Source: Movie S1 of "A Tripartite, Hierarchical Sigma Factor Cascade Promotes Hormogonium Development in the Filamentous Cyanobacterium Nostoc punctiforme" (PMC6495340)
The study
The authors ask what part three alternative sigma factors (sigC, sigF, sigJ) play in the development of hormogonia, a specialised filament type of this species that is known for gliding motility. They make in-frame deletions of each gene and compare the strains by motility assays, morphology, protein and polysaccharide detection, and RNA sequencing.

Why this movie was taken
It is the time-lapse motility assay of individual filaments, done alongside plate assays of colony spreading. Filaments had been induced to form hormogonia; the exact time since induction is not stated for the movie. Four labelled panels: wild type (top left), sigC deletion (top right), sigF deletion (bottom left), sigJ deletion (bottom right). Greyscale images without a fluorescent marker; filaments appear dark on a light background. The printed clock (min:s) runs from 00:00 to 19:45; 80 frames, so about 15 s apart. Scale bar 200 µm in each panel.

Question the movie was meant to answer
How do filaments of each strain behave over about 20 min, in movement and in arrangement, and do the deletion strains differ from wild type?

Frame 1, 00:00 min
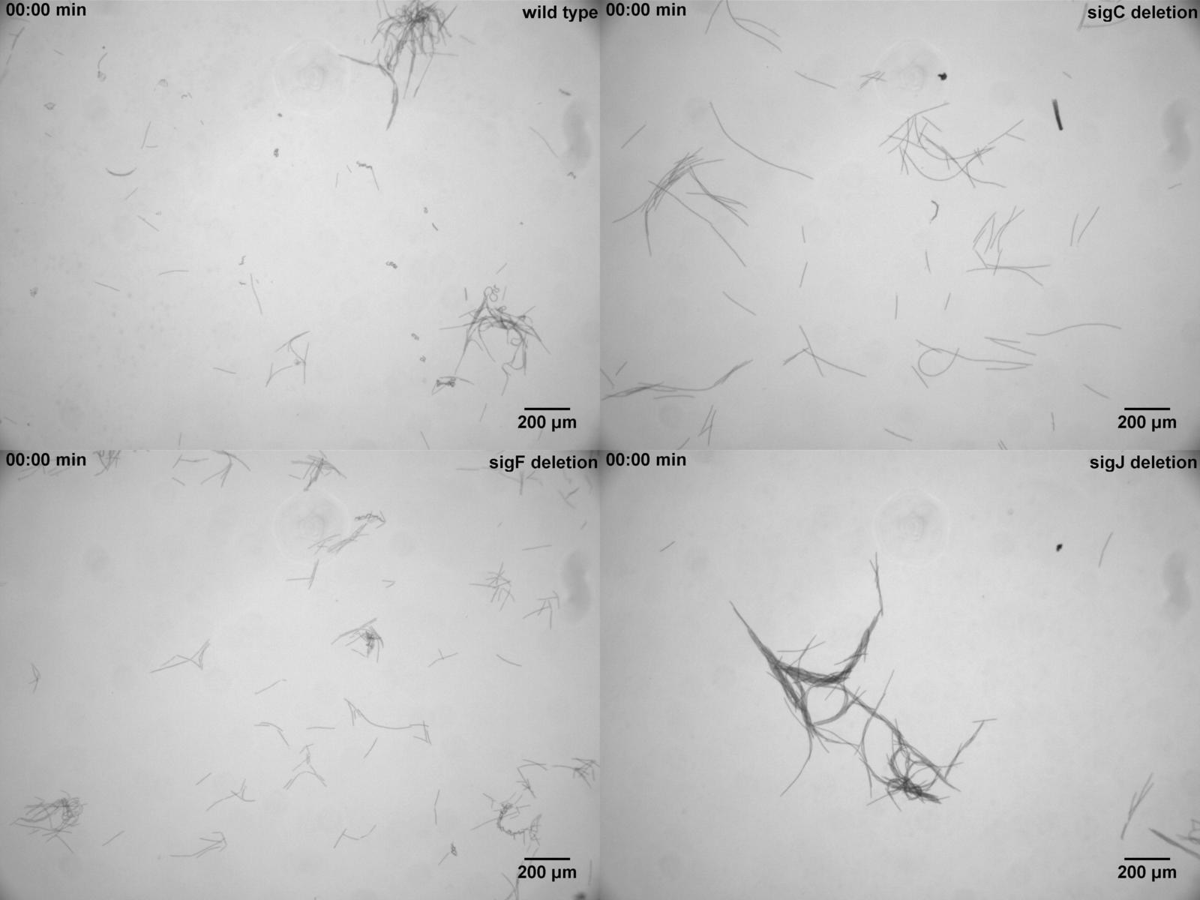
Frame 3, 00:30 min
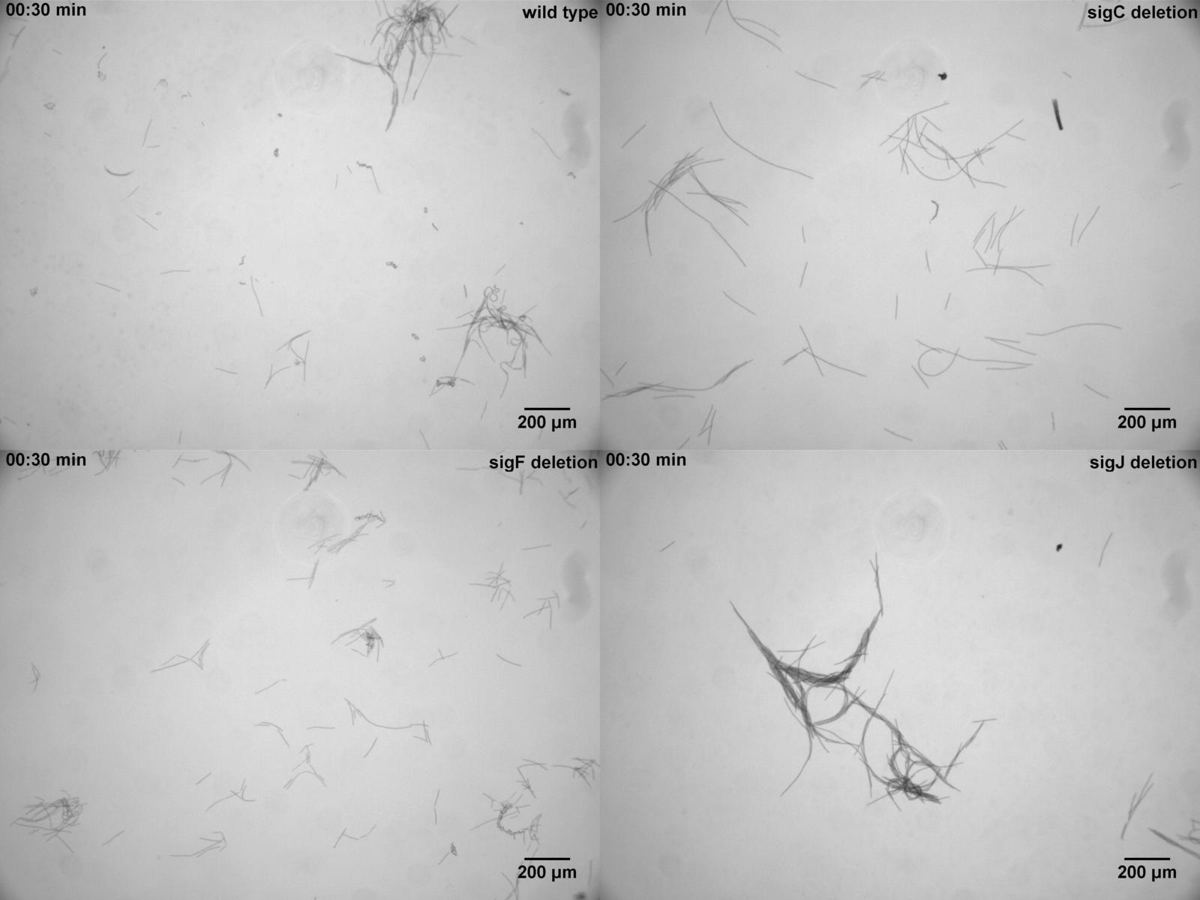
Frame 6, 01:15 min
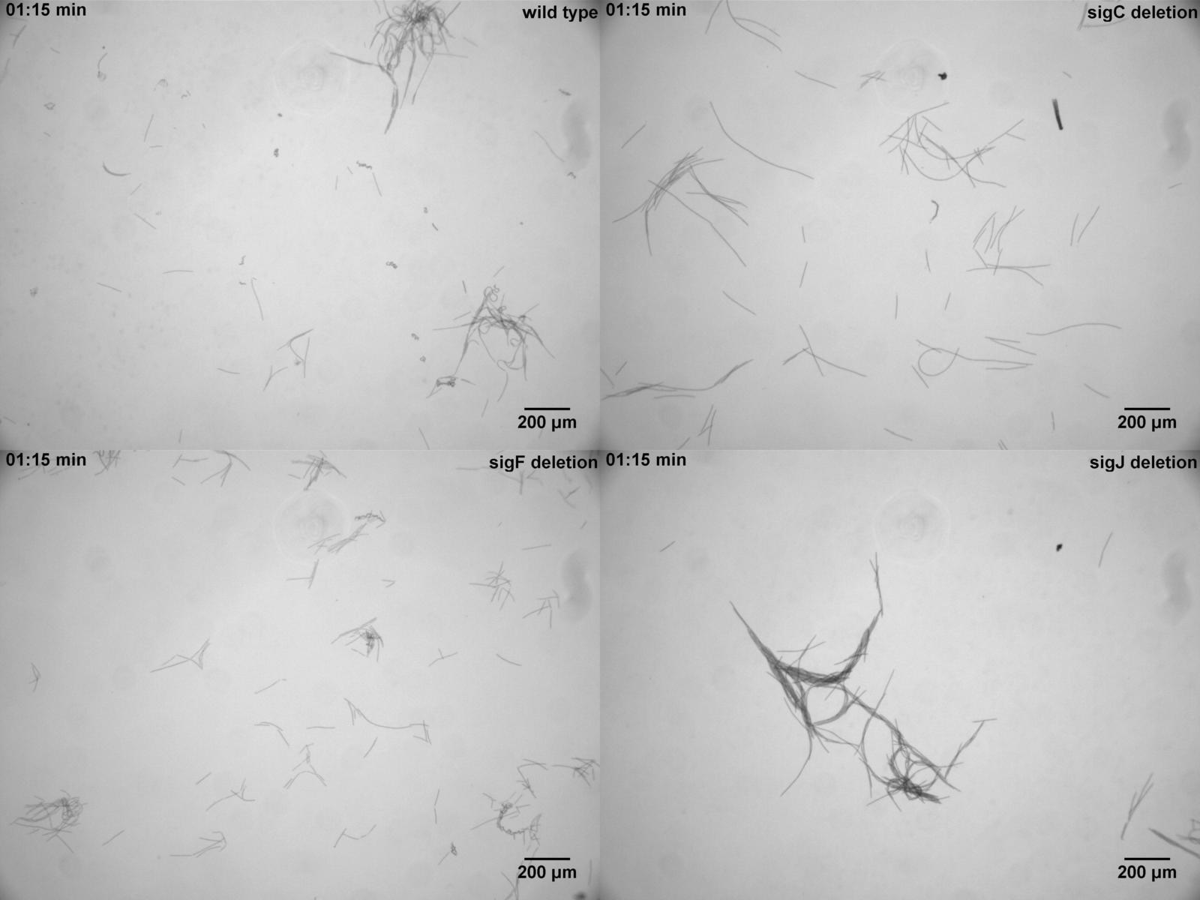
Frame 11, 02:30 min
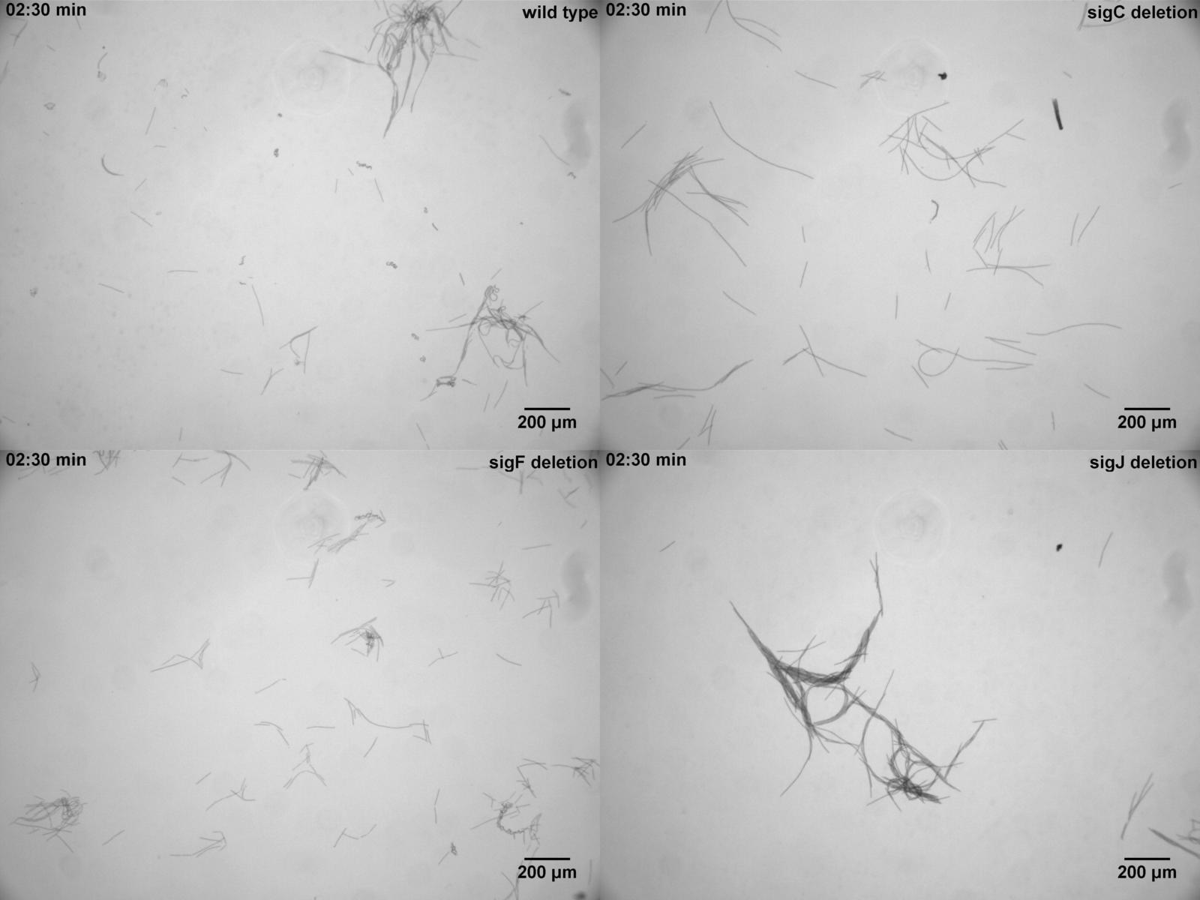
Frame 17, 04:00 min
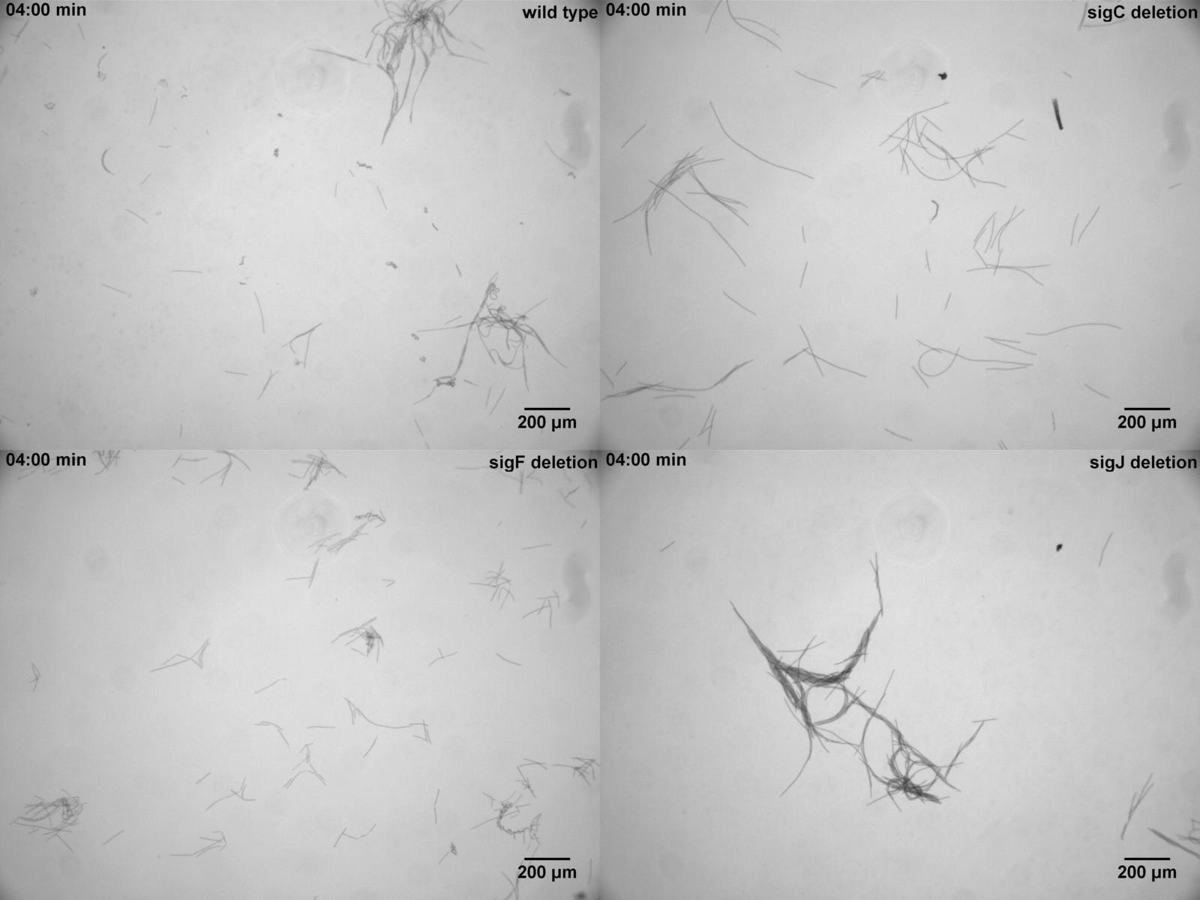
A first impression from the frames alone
Bundled hormogonia appear to reach higher speeds than lone ones, and the tapered bundle speeds up while the lone curved filament slows. The tip advances recorded in the notes give about 0.3 µm/s for the tapered bundle at 02:30-04:00, about 0.4-0.5 µm/s at 06:30-11:30, and about 0.5-0.6 µm/s from 11:30 on. The upper side arms run at about 0.6 µm/s. Lone straight chains mostly move at 0.1-0.5 µm/s, and the curved lone chain falls from about 0.4 to 0.3 µm/s in the same field and over the same time. A fall in illumination, humidity or overall health would not slow one and speed up the other. Possible reasons (inference) are that chains sharing a bundle lay and reuse more polysaccharide, that a growing share of outward-pulling chains removes internal tug-of-war, or that chains in the arms are simply longer or at the front. A tip can also seem to speed up when a faster chain overtakes the leader inside the bundle.

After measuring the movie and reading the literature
Bundle tip speeds up because leaders swap
In the one bundle of gliding cyanobacterial filaments that seemed to accelerate, the tip sped up because a faster filament slid out past the one that was leading, and filaments in bundles were not measurably faster than filaments on their own.

What cannot be tested comes first: no single filament is marked inside a bundle, no polysaccharide is stained, and there is one movie. Cause is therefore untested, and the leader swap is counted in one bundle of one.

Hormogonia of Nostoc punctiforme glide along their long axis. In the wild-type panel a tangle sends out arms of several filaments, and the first reader saw one tapered arm accelerate while lone filaments stayed slow. Does company make a filament faster?

The tip's acceleration is real. It holds near 0.37 µm/s, then steps at 10.5 min to 0.58, without drift. The images show a thin strand sliding out of the thick tip. Darkness just behind the tip falls from 2.1-2.5 filament units to 1.2, and from the point of emergence two lines run forward, at 0.31 and 0.62 µm/s. The tip is thus a succession of leaders, the condition the first reader named as refuting. A backward line at 0.60 suggests that the new leader was already fast while buried, but it is no stronger than lines elsewhere in the bundle. Against a simple swap, the thick edge runs somewhat ahead of the old tip's extrapolated path and later speeds up, and the tip touched debris just before the step.

Are bundled filaments faster in general? With one estimator, medians are 0.25 (lone) and 0.26 (nine bundle regions), then 0.205 and 0.22; neither pair differs significantly. Seventeen lone tracks span 0.08-0.615 µm/s, overlapping all timed leaders but the 0.65 left one. Three upper leaders at 0.53-0.65 do exceed most lone filaments; choosing the front-runner can explain that, but this is inference. A modest advantage is not excluded.

The curved filament does slow, from 0.45 to 0.33 µm/s, but is 2.2 times darker than single filaments, probably a small bundle circling. Twelve of 14 lone filaments slow, yet two accelerate without a bundle. Seven of nine bundle regions slow too, so mild field-wide slowing is possible.

The source paper uses this movie only for loss of motility and for sigJ aggregation; Figs 1, 2, S1 and S2 show no speeds. The nearest work, on Oscillatoria lutea, describes unequal speeds and free sliding with bundling. In N. punctiforme chaperone mutants, aggregates move while single filaments rarely do, so group help may matter when polysaccharide is short. Here, the ordinary reading fits better: unequal gliders share a track, and a faster one comes to the front.

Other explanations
1) Shared or reused polysaccharide makes bundled chains faster. For: dnaK1/dnaJ3 mutants move within aggregates but rarely singly, and added HPS helps (PMC9239167); upper leaders are fast and steady. Against: equal medians; lone filaments reach 0.58-0.615; a leader is on fresh ground. Untested for cause (no stain). About 15% as a contribution, not as the cause of the step.
2) Falling tug-of-war. Against: step, and a thin strand emerges. About 3%.
3) Release from debris touched at about 9.5-10 min, or the old leader itself accelerating. For: timing near the 10.5 min break; the thick edge is not an exact extension of the old line. Against: tip darkness falls to about one filament; two forward lines at 0.31 and 0.62 and a possible fast line before contact. About 5%.
4) Longer chains faster. Against: rho 0.30, p=0.27, n=16; above 50 µm rho -0.18, p=0.57. Lengths inside bundles not measurable. About 5%.
5) Field-wide change. The first reader dismissed it because bundle and curved filament diverge; that divergence is leader swapping, and 12 of 14 lone tracks and 7 of 9 bundle regions slow, so a mild shared slowing is compatible but not shown; two lone tracks accelerate.
6) Artefact. No drift, and frame differences are near-uniform: excluded for the tip.

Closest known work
NEAREST: PMC11578882 (opened, passages): Oscillatoria lutea filaments glide over one another without discernible friction, model speeds are constant per filament and drawn from a distribution in agreement with experiment, and dense bundles form. Same: unequal speeds and free sliding in bundles. Differs: species; no leader swap at a tip in the passages read. Left as new: one worked example in N. punctiforme.
PMC12286601 (opened, passages): Fluctiforma, about 0.5 µm/s, nearly independent of length on agar. Differs: no lone v bundled comparison seen; reversals studied.
PMC9239167 (opened, passages): N. punctiforme dnaK1/dnaJ3 mutants move in aggregates but rarely singly; HPS improves motility. Differs: mutants, no speeds in passages read.
PMC4561352 (opened, passages): Oscillatoria tendrils of interwoven filaments separate into single ones; speeds for individuals only.
PMC11178357 (opened, passages): speed recorded against length for buckling.
PMC2230681 (opened, passages): Myxococcus A-S+ cells move only near others; peninsulas advance more slowly than cells.

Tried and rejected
Threshold tip-tracking of the left and lower arms jumped between pieces; replaced by guided edge fits, whose guides were drawn by hand. Structure-tensor speeds read about 25% low (lone A 0.43 v about 0.55), used only for relative comparison. In a check tracking merged neighbours for E, G, H, Q, R; only clean edges used, G left out. C (dense, curved) and K (about 1.8x darkness) left out of lone edge statistics; the structure-tensor lone lists came from a check typed by hand, C omitted and K also omitted, G kept. Lone lengths for E, H, Q read from kymographs. Tracks are hand-picked and bundle regions are not independent filaments, so p values are indicative. Back-projection of the new leader gives a line at 0.60 µm/s but no stronger than interior controls. Darkness near the tip before 3 min in a check is spoiled by background subtraction. Leader swaps in the other arms were not counted.

